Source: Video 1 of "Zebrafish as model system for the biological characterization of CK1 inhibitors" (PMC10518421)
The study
The authors compare human and zebrafish forms of the kinase CK1 in the test tube, then treat living zebrafish embryos with small-molecule CK1δ inhibitors, or inject morpholinos against csnk1da or csnk1db, and examine development and the heart.

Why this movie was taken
It belongs to a set of six heart movies covering inhibitor-treated and morpholino-injected embryos and controls. This one is the solvent control: a wild-type (TüAB) embryo kept in DMSO without inhibitor from 24 h post fertilization (hpf), most likely filmed at 72 hpf, after 48 h. The embryo is immobilized in 2.5% methylcellulose. Single panel, transmitted-light colour view of the heart region on an inverted Leica microscope; no fluorescent marker is described, so colours are those of the unlabelled tissue. No clock or scale bar is visible; frame interval and magnification are not stated.

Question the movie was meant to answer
What do the heart's form, its movement and the movement of blood look like in a solvent-treated embryo?

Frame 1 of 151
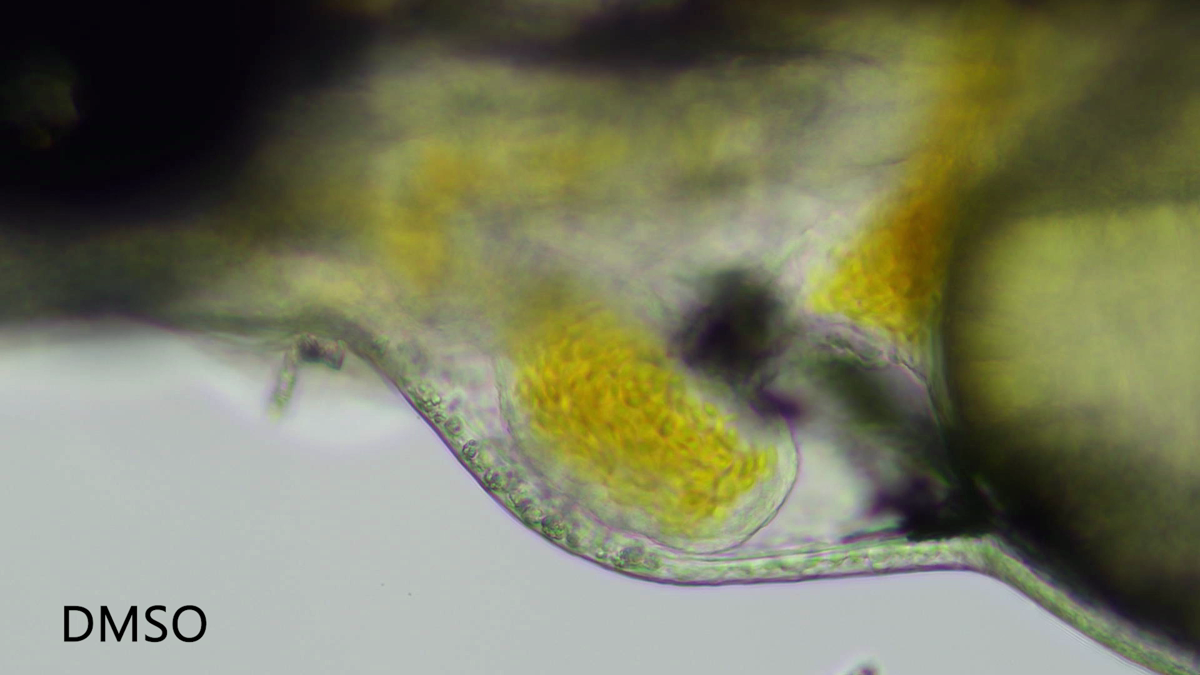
This is the two-chambered heart of a zebrafish embryo, hanging in the pericardial cavity between the head, with its dark pigmented eye, and the yolk. Venous blood normally collects over the yolk in the common cardinal veins and sinus venosus and enters the thin-walled atrium. It then crosses the atrioventricular canal into the thicker ventricle, which ejects it through the outflow tract toward the gill arches. Pacemaker cells at the inflow end trigger each beat, and calcium release in the cardiomyocytes drives contraction. Haemoglobin absorbs light, so the unlabelled erythrocytes trace the blood.

The study asks whether inhibiting CK1δ disturbs heart form, beating or flow. This solvent-treated embryo supplies the baseline.

The ventricle is now filled, probably near the end of diastole: densely packed erythrocytes distend its lumen, and a clear rim of wall separates them from its smooth, rounded outer contour. A second pool of blood lies against the yolk, probably in the venous inflow or atrium, whose border with the ventricle is partly hidden by melanophores. Fainter blood toward the head probably marks the outflow and arch vessels. The ventricle lies close to the ventral body wall, with only a modest fluid space behind it, so there is no obvious pericardial oedema. Rate and rhythm cannot be judged from one frame.

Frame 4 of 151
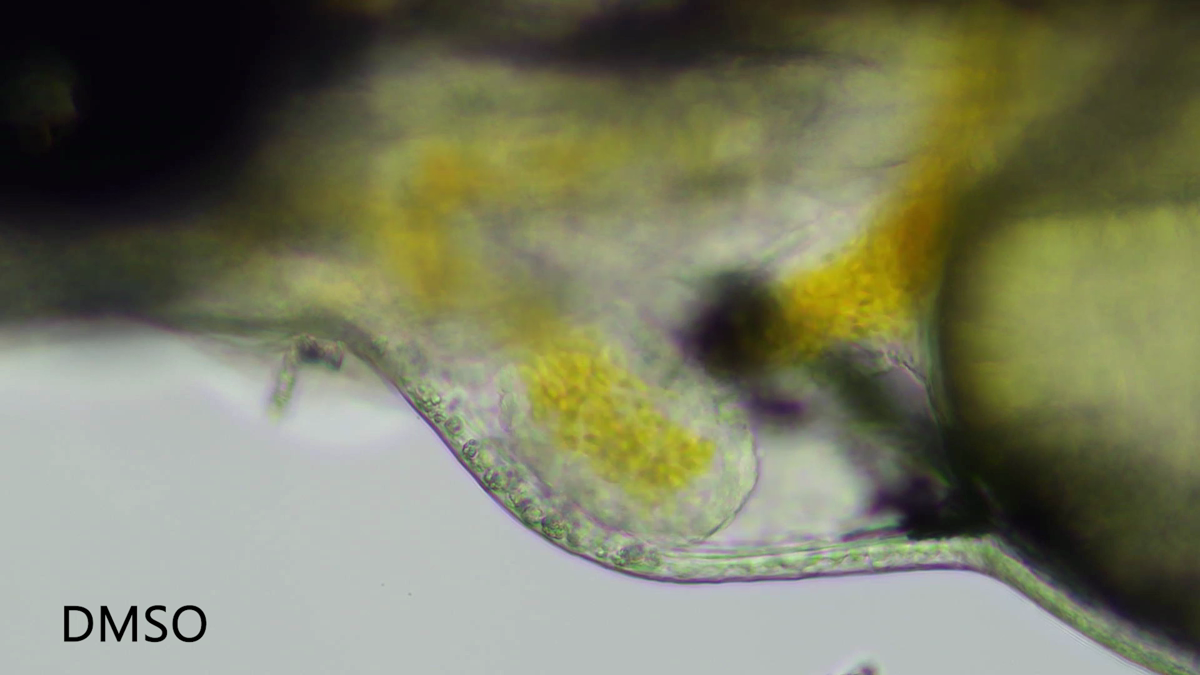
The ventricle has entered systole and is ejecting its blood, which supports the earlier reading that it was near end-diastole. Over these frames the erythrocyte-filled lumen narrows and shortens steadily. The clear wall around it thickens, and the ventricle's rounded end draws in from the yolk side, widening the fluid space there. The cardiomyocytes are probably shortening together after calcium release; because their volume is nearly constant, shortening thickens the wall as it squeezes the lumen. Blood in the path toward the head becomes a denser, more continuous column, consistent with ejection through the outflow tract.

Meanwhile, the pool beside the yolk broadens and advances toward the atrioventricular region, behind the melanophore. This is most likely the atrium relaxing and refilling from the venous inflow while the ventricle contracts, the alternation expected of sequential chamber activation. No blood visibly returns from the ventricle, but the melanophore hides part of the canal, so slight backflow cannot be excluded.

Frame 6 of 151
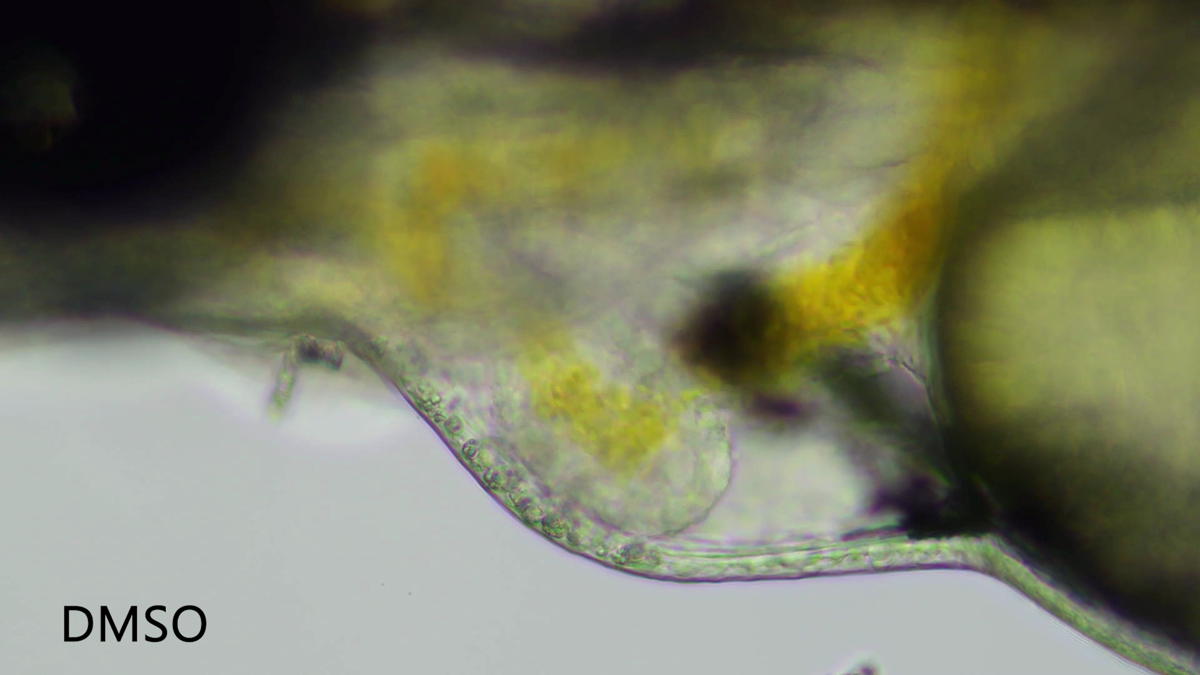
The ventricle is now late in systole, still shortening and emptying. Its yolk-side end has drawn further toward the outflow, and its blood has shrunk to a short, irregular core inside a broad clear wall. The lumen has not closed, so some blood remains. The segment leading toward the head has paled while blood persists in the vessels beyond. Ejection has probably passed its peak and the outflow tract is clearing, although blur or a shift in focus could also thin the signal.

The atrium has probably kept filling: its blood now shows around the lower and ventricle-facing edges of the melanophore, nearer the atrioventricular canal. A thin strand of erythrocytes has also appeared between the ventricular core and the melanophore, probably marking the canal. It could be blood squeezed back or trapped there, or the first blood arriving from the atrium. Valve leaflets are still maturing at about this age in other studies, but the strand's direction of flow is unresolved here, so it does not establish regurgitation.

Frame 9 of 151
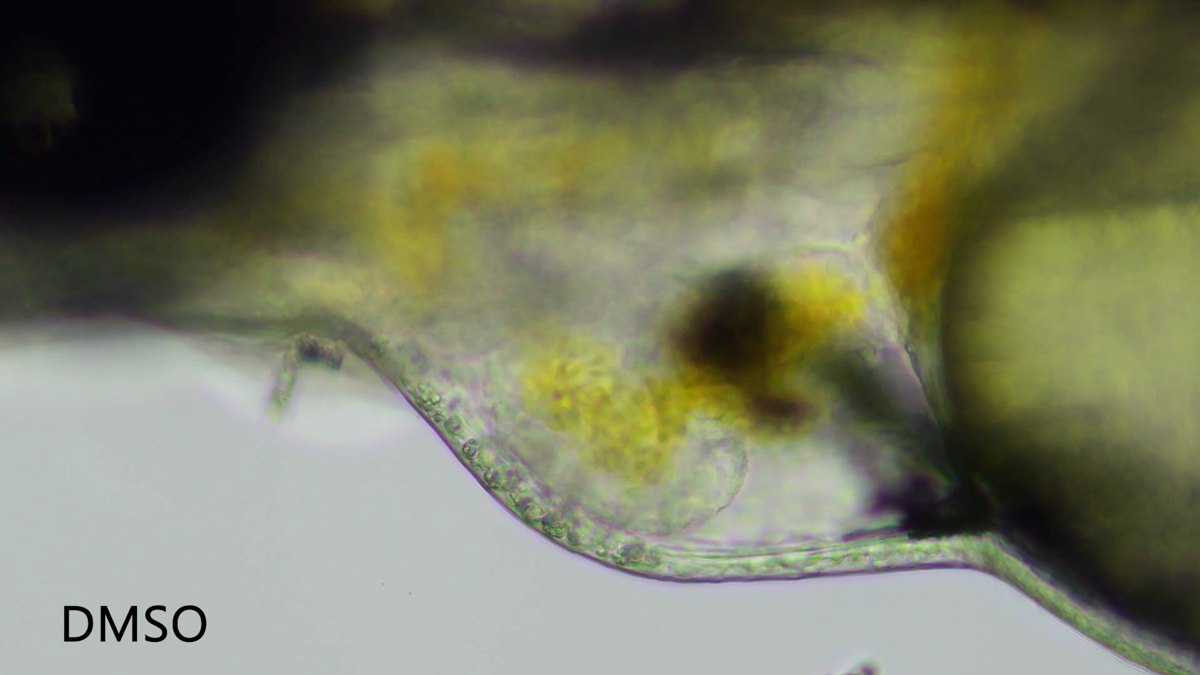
The atrium has now contracted and is driving its blood into the relaxing ventricle. Its inflow end empties first: the blood column narrows beside the yolk, thins to a neck, then breaks from the venous pool, leaving a clear, wall-bounded gap. Meanwhile, blood accumulates on the ventricular side of the melanophore. This inflow-to-canal order fits excitation starting in pacemaker cells at the venous pole, as known from other work. Early narrowing there probably also limits backflow into the vein.

The ventricle changes little at first; then a broad bridge of erythrocytes joins its core past the melanophore, its blood pool widens, and its rounded end moves back toward the yolk. This supports the earlier placing of the atrioventricular canal and marks the start of ventricular filling, although the first thin strand's direction remains unresolved. The break also clarifies the anatomy: the blood remaining against the yolk is venous inflow, while the detached part is atrial.

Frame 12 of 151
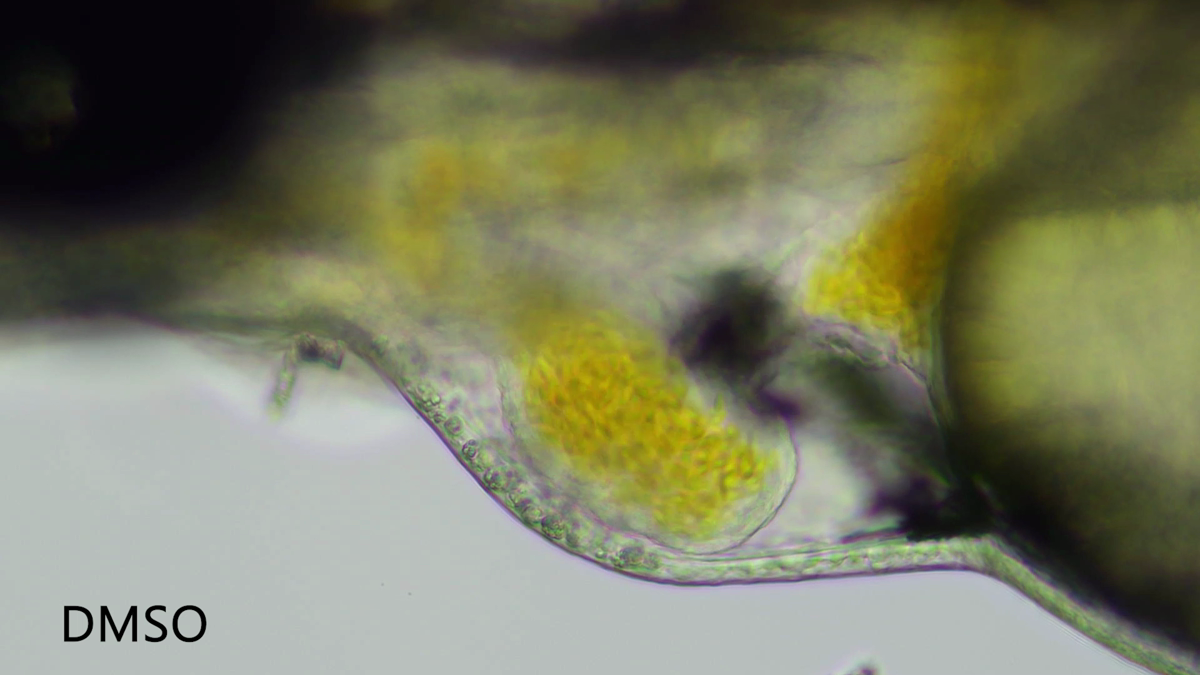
The atrium has finished emptying and the ventricle has refilled, completing diastole. Most of the transfer is abrupt: the ventricular lumen fills with packed erythrocytes as the atrial blood dwindles to a trace beside the melanophore. The ventricle then gains only a little more, its rounded end reaching back toward the yolk and its relaxed wall stretching thin. This timing suggests that atrial contraction does most of the filling, as reported in other embryonic zebrafish hearts.

The bridge of erythrocytes then disappears, leaving clear tissue between ventricular blood and melanophore. The atrioventricular canal has probably closed or simply emptied; no blood visibly returns to the atrium.

Venous blood is already advancing from the yolk side into the gap left at the inflow, so the atrium is probably relaxing while the ventricle remains full. The heart is close to its starting state, suggesting a cycle of about 11 frames, but without a frame interval this gives no heart rate.

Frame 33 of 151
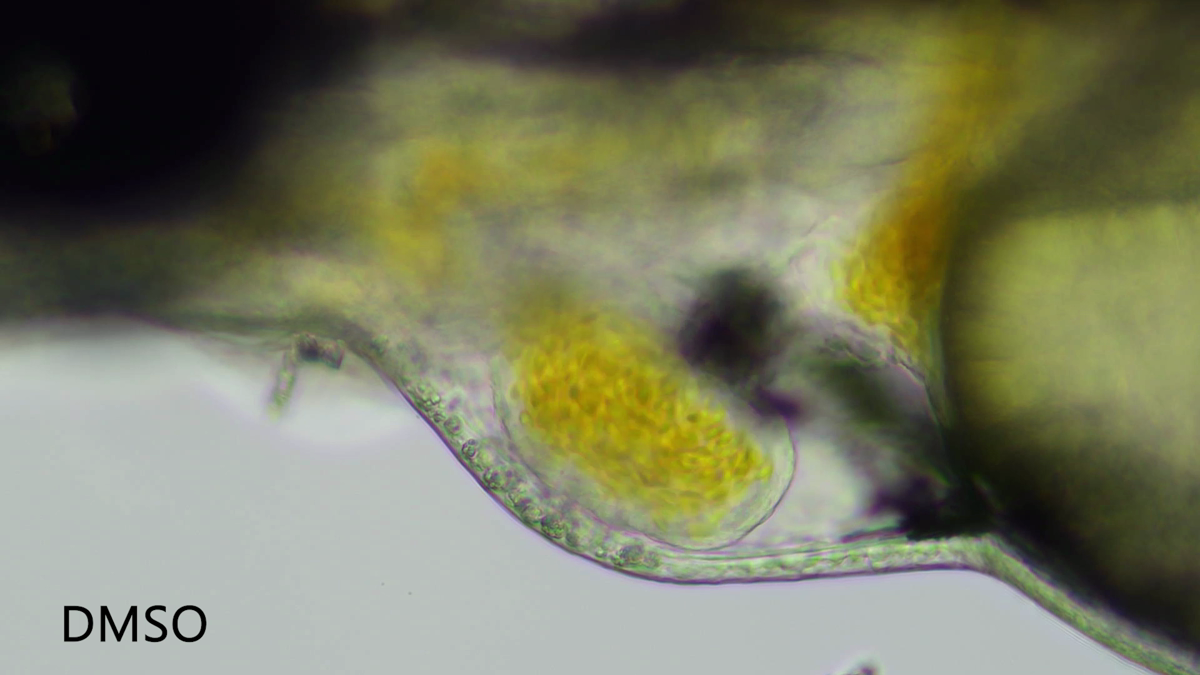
The heart has kept a stable two-chamber beat, and its resting state is unchanged. If the roughly 11-frame cycle held, about two more beats have passed. The ventricle is again full and relaxed at nearly the same size and position, while venous blood is just re-entering the atrium. Each ventricular contraction still leaves some blood behind, and the pericardial space has not visibly widened.

The repeat also shows an asymmetry. The ventricle ejects gradually, over about six frames, but refills within about two, only after atrial blood has separated from the venous pool. This strengthens the case that atrial contraction does most of the filling. The atrium itself fills more slowly, while the ventricle shortens. Venous pressure and elastic recoil of its wall probably drive this; the shrinking ventricle may help by lowering pericardial pressure, an effect described in adult fish but not measurable here.

Such consistency suggests steady pacemaking and atrioventricular conduction in this control, though longer-term rhythm remains untested.

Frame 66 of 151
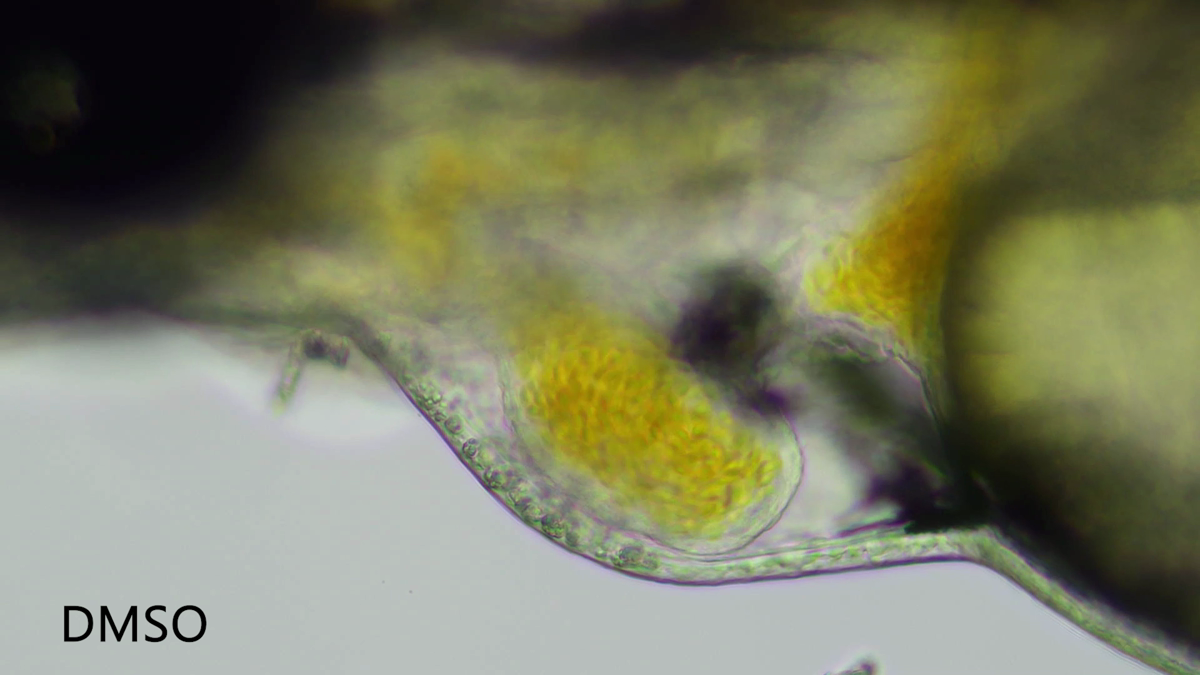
The heart is still beating in the same regular order, although the embryo has begun to move. The ventricle is full at frames 44, 55 and 66, so three beats have followed the last note about 11 frames apart, with none dropped or extra. Pacemaker firing and atrioventricular conduction therefore look stable. From about frame 52 the head shifts slightly, and by frame 66 the body wall is displaced too, probably by trunk or head muscle; the ventricle still fills to nearly the same size.

These beats also bear on backflow. As the ventricle ejects, the atrium's blood advances as one column from the venous side, darkening the melanophore lying over it before reaching its ventricular edge. A broad bridge into the ventricle forms only after the atrium has parted from the vein. Large regurgitation is therefore unlikely; a small leak remains possible.

The atrium empties almost completely, while the ventricle again keeps an irregular core of erythrocytes. Its broad clear rim in systole may include cardiac jelly and plasma as well as muscle, and early trabeculae, known from other work at about this age, may roughen the core's edge.

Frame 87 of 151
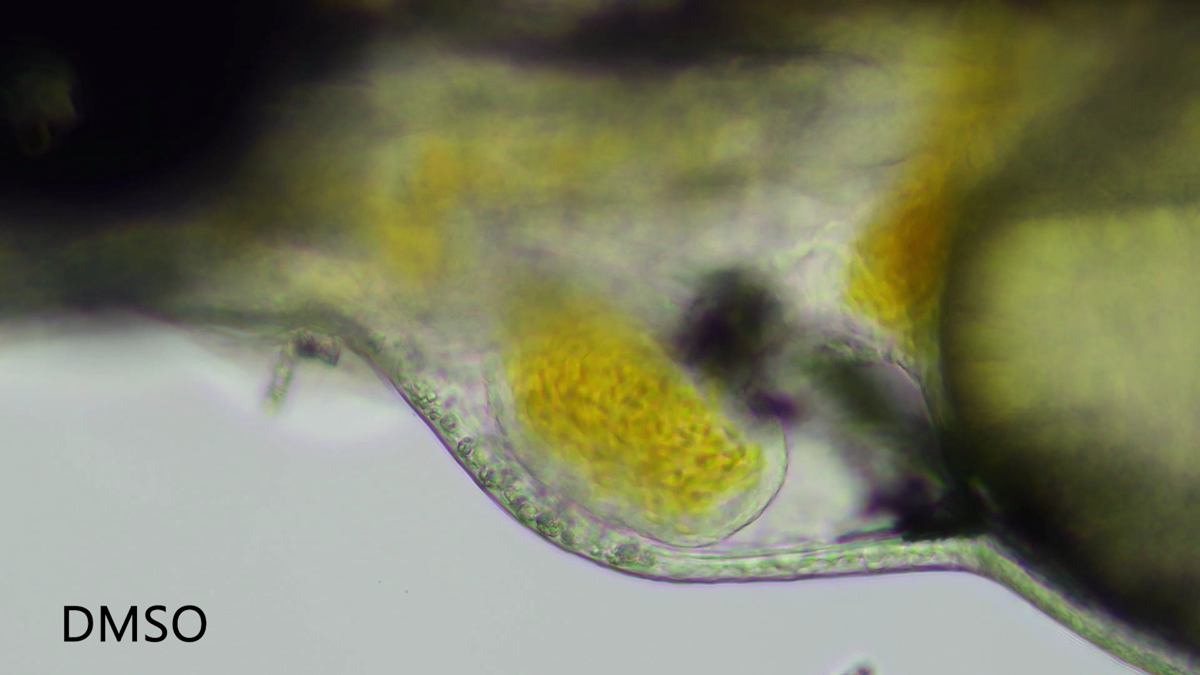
The embryo has moved, but its heart has kept the same rhythm. Over frames 66–69 the head and yolk shift toward each other, together by roughly 5% of the ventricle's length, and mostly return by frame 70. A moving dish would carry both the same way, so the body probably flexed or rolled. Full ventricles at frames 66, 77 and 88 remain about 11 frames apart, with no dropped beat, slowing or lasting pericardial swelling. The pacemaker was therefore not visibly disturbed.

These beats add evidence for forward flow at both ends of the heart. The venous blood beside the yolk narrows most as the atrium parts from it, then broadens again once the atrium has almost emptied; the contracting inflow end probably limits reflux. The outflow segment stays pale through most of ventricular refilling, then darkens as the ventricle reaches full size, and the vessels toward the head darken about a frame later. The ventricle is therefore refilling from the atrium rather than the arteries. Outflow valve closure or wall constriction could prevent arterial reflux, but the outflow is too blurred to tell these apart or exclude a small leak.

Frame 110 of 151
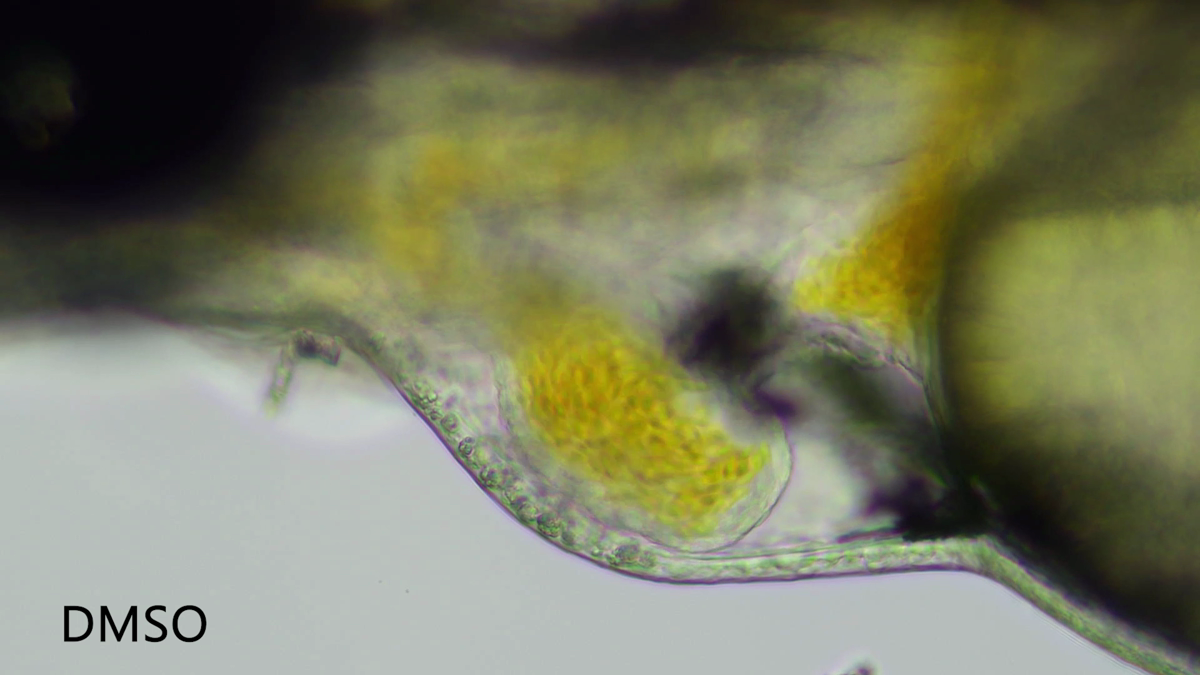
The heart has completed about two more beats with no lasting change. The filled ventricle of frame 109 closely matches frame 87, again giving about 11 frames per beat, and the pericardial space has not widened. Now the ventricle is still full as venous blood starts back into the atrium.

This beat shows where the ventricle holds its residual blood. As it ejects, erythrocytes withdraw from the rounded apex, leaving a core between canal and outflow. Incoming atrial blood joins that core first and the apex fills last. Stronger narrowing at the apex could explain this, but so could chamber shape; no activation direction can be inferred.

The atrium begins contracting roughly five frames before the ventricle visibly starts ejecting, nearly half a cycle. Slow conduction through the atrioventricular canal, known from other work, probably contributes to this delay. The thin strand at the canal recurs late in systole, just before the atrium parts from the vein, so it seems to be a regular feature; its direction remains unresolved.

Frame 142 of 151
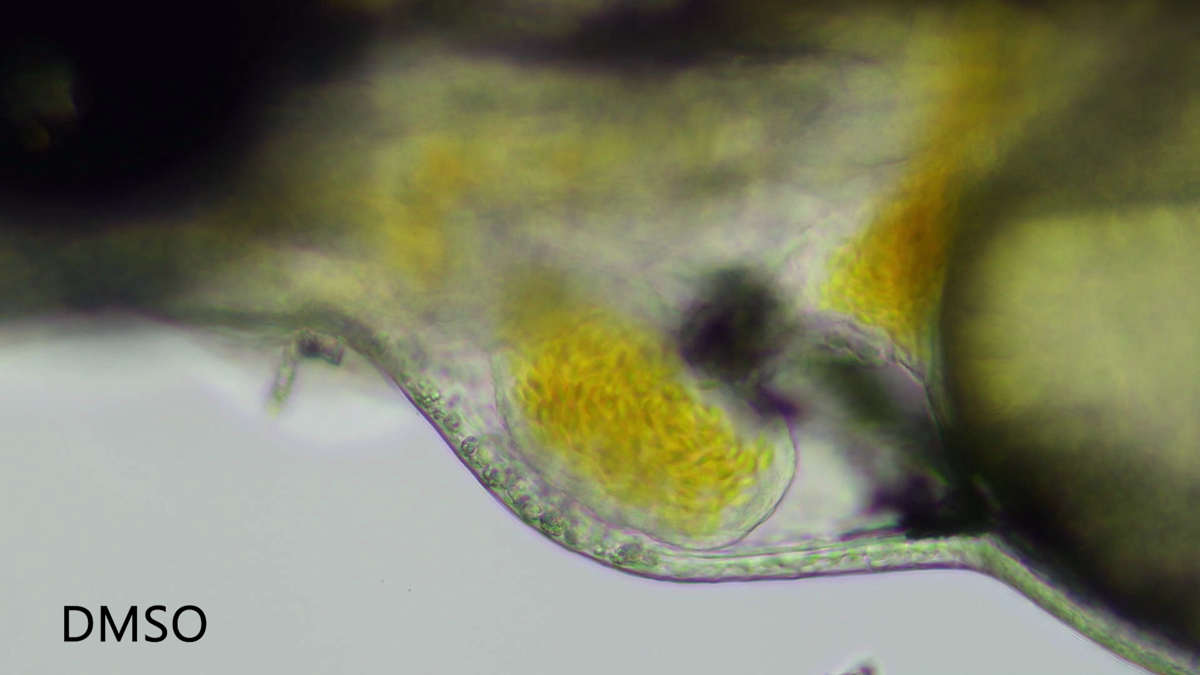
The control heart has kept its steady rhythm for three more beats. The ventricle again ends diastole packed with erythrocytes as venous blood starts back into the atrium, with full ventricles at frames 120, 131 and 142, still about 11 frames apart. Filled size, residual blood and pericardial space show no lasting change, despite a smaller body movement from about frame 130.

These beats add a clue about the thin strand at the atrioventricular canal. It appears as the ventricle reaches its smallest size, at about frames 115, 126 and 137. It may thin in the next frame, but a faint band of blood stays in the gap until the main filling begins; the gap does not return to the clear tissue seen earlier in systole. Meanwhile the ventricular core has stopped shrinking and widens slightly. This fits a trickle of early inflow as the ventricle relaxes; early filling by ventricular suction has been described in zebrafish embryos [PMC2773122]. A slight leak or trapped blood remains possible, because the strand often first appears already joined to the core, and atrial blood out of focus could add to the band.

Over these beats the solvent-treated heart shows no visible decline in filling, ejection or coordination.

